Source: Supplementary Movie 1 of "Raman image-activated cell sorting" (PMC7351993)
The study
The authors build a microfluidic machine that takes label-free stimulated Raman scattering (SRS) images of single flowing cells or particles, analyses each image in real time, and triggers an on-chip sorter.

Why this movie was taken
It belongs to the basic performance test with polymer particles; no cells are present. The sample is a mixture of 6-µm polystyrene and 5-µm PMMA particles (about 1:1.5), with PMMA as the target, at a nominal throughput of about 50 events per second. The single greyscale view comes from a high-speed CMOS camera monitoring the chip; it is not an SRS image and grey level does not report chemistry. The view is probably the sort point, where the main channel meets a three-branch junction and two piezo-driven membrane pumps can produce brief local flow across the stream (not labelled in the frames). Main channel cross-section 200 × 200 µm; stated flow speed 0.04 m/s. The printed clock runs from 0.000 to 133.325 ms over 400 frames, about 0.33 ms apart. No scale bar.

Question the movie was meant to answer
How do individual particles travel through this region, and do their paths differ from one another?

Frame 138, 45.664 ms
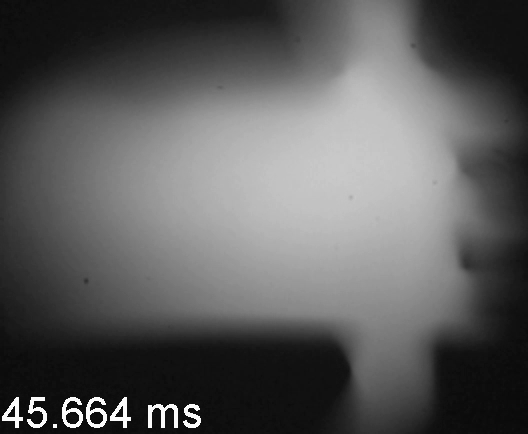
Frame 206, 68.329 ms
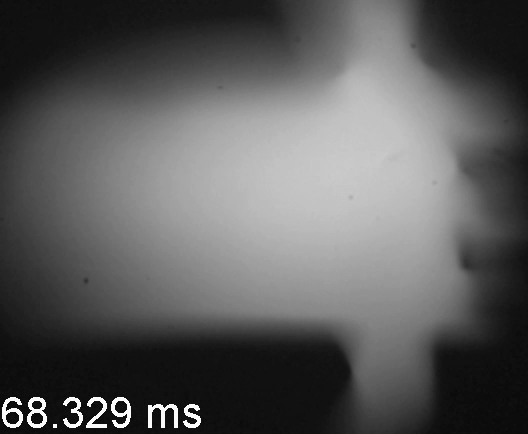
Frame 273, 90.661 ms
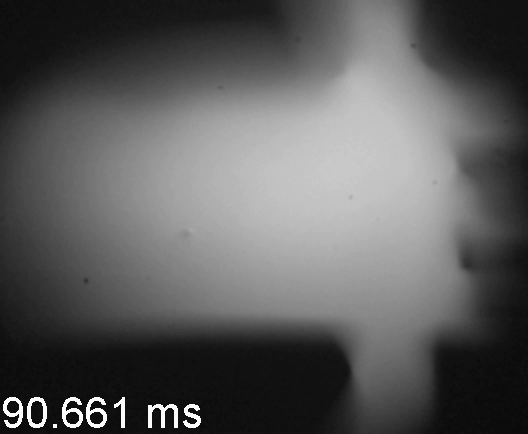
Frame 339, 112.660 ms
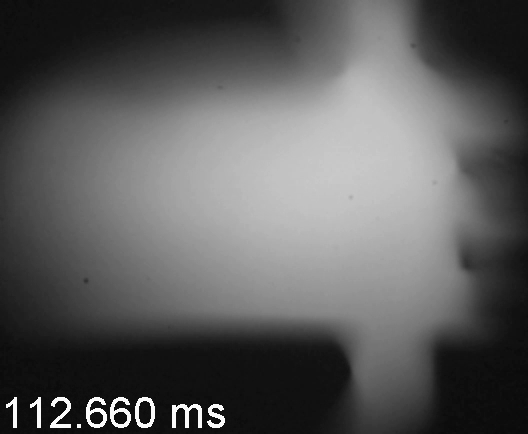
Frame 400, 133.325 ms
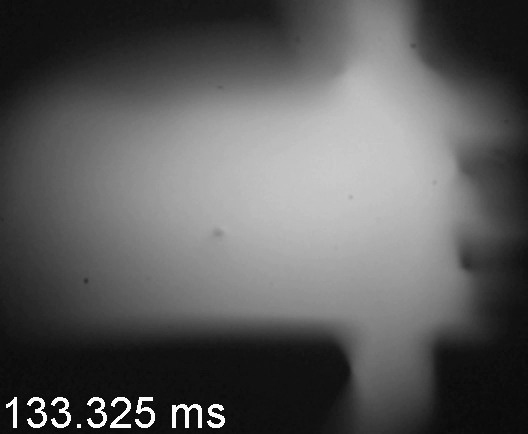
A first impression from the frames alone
The two sorting strokes look like opposite halves of one step-and-hold pump cycle, each sending one bead to a different outer branch. Frames, by my full-frame notes: the third bead is shifted about 55 µm to the left from about 66.7 ms, and the fourth about 65 µm to the right from about 93.3 ms. Neither bead shows a return jump. A weak optical change in the right-hand passage begins with the first stroke, persists between strokes and disappears with the second. Established: a membrane that returned at once would pull the fluid back, and in low-Reynolds flow much of the displacement would be undone. Inference: the membranes step, hold, and step back only for the next target, so a full actuator cycle serves two targets and no idle reset stroke disturbs neighbours. With only two strokes, chance alternation or a slow hidden reset remains possible.

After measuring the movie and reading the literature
Sorter pushes two beads to opposite sides
In this one movie the sorter pushes one bead to one side and the next sorted bead to the other, with a pump state that seems to be held in between, just as the paper's methods say it was designed to do.

Some tests could not be made. There is no drive voltage, no companion movie, no third stroke, and no bead or tracer inside the crossing for most of the interval between strokes. Two strokes alone cannot prove strict alternation.

What is seen: polymer beads cross the sort point of a chip. Six enter and five reach the crossing. Two of five, the third and fourth, are pushed in opposite directions by about 54 and 65 µm, using a scale inferred from the stated flow speed. The other three go straight on.

The first reader proposed two halves of one step-and-hold cycle. The best evidence is an edge of the bottom wall, upstream of the crossing. Its fitted position changes at the first stroke, drifts by only 0.003±0.013 px over 64 frames, and goes back at the second. The two steps are about ten times the scatter of quiet frames. The upper passage behaves likewise. A full slow reset should have shown.

Not every trace is so clean. The lower passage, which the first reader used, regains over a third of its darkening during the hold and overshoots afterwards; its right edge relaxes by more than half; the branch tips hardly return; and the main-channel control shifts slightly. Fluid of different optical appearance also leaves that passage after the first stroke and may explain part of this. That the wall reports the actuator's position is my inference.

'No return jump' also needs narrowing. Bead 4 moves back about 6 µm in one frame. Two of two sorted beads alternate from frame to frame after the stroke, with every tracker setting tried, and three of three unsorted beads alternate far less. A damped oscillation would fit; its cause is untested. It does not undo the sort.

The explanation is already printed. The Methods describe opposite-phase membranes, a 1 ms ramp, a shared outlet and no need to initialise the pumps. The purity calculation says that the next target is pushed opposite to the preceding sort action. I viewed Figures 1 to 4 and read the supplementary captions and table. Supplementary Fig. 2b, the working drawing, could not be displayed.

So the first reader's inference agrees with the authors' stated design. What is left over is a faint wall signal in one interval and a small bounce in two beads. I score it low.

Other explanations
1. Pulse returning to baseline within milliseconds, direction alternating by chance. Two strokes alone cannot exclude chance alternation. Against: displacement is kept in 2 of 2 beads, the wall stays displaced, and the text says ramp and opposite direction. About 2%.
2. Slow hidden reset between strokes. For: lower-passage brightness and edge relax partly during the hold. Against: wall and upper passage are flat in the same interval; bead 4 approaches at y=231.0-231.5 at x=290-310, between the same limits as beads 1, 2 and 5 to within about 1 px, though this is only the edge of the crossing. No bead or tracer samples the crossing between about frames 217 and 281. About 4%.
3. Held optical change is only different fluid from the lower passage. For: a streak leaves it at frames 203-217 and is carried downstream, and the relaxing part there may be such fluid. Against: the bottom wall upstream and the upper passage change over the same interval. About 10% as the full account of the optical change; the pump reading does not need it.
4. Drift, flicker or splicing. A slow drift may explain the non-returning branch-tip shift. Against it as the main cause: no duplicated frames, quiet-frame steps at most 0.031 px. The main-channel control is not perfectly quiet: -0.12 grey level during the hold. About 1%.

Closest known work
PMC7351993 (source, opened): nearest known result. Same: opposite successive sort directions, no initialisation stroke, ramp drive. Left as new: only the camera's held wall signal and the few-micrometre alternation after each stroke, neither found in the passages and figures I saw. The text cites its reference 28 as the earlier sorter; no open copy was found, so it was not read and may contain either detail. PMC7058616 (opened): mentions sorting only as a future addition. PMC10301842 (not opened; search opening): dual pump for liquid exchange around single cells, not sorting. PMC9117265 (not opened; search opening): spark-bubble actuation.

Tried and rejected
Whole-chip rigid shift as the held signal: rejected, because fitted shifts differ in sign and size between regions; the dust spot is too noisy to decide. Brightness ringing in the passages: no clear excess over the control region. Bounce as tracker noise or frame-timing jitter: persists with four tracker settings, and x shows no matching excess; changes in the bead's blurred shape may still add error. A possible third step of 0.042 px in the hold: it is the tail of the first stroke in the sliding window; between frames 223 and 269 nothing exceeds 0.031. Eight literature searches found no earlier open paper on the alternating sorter.

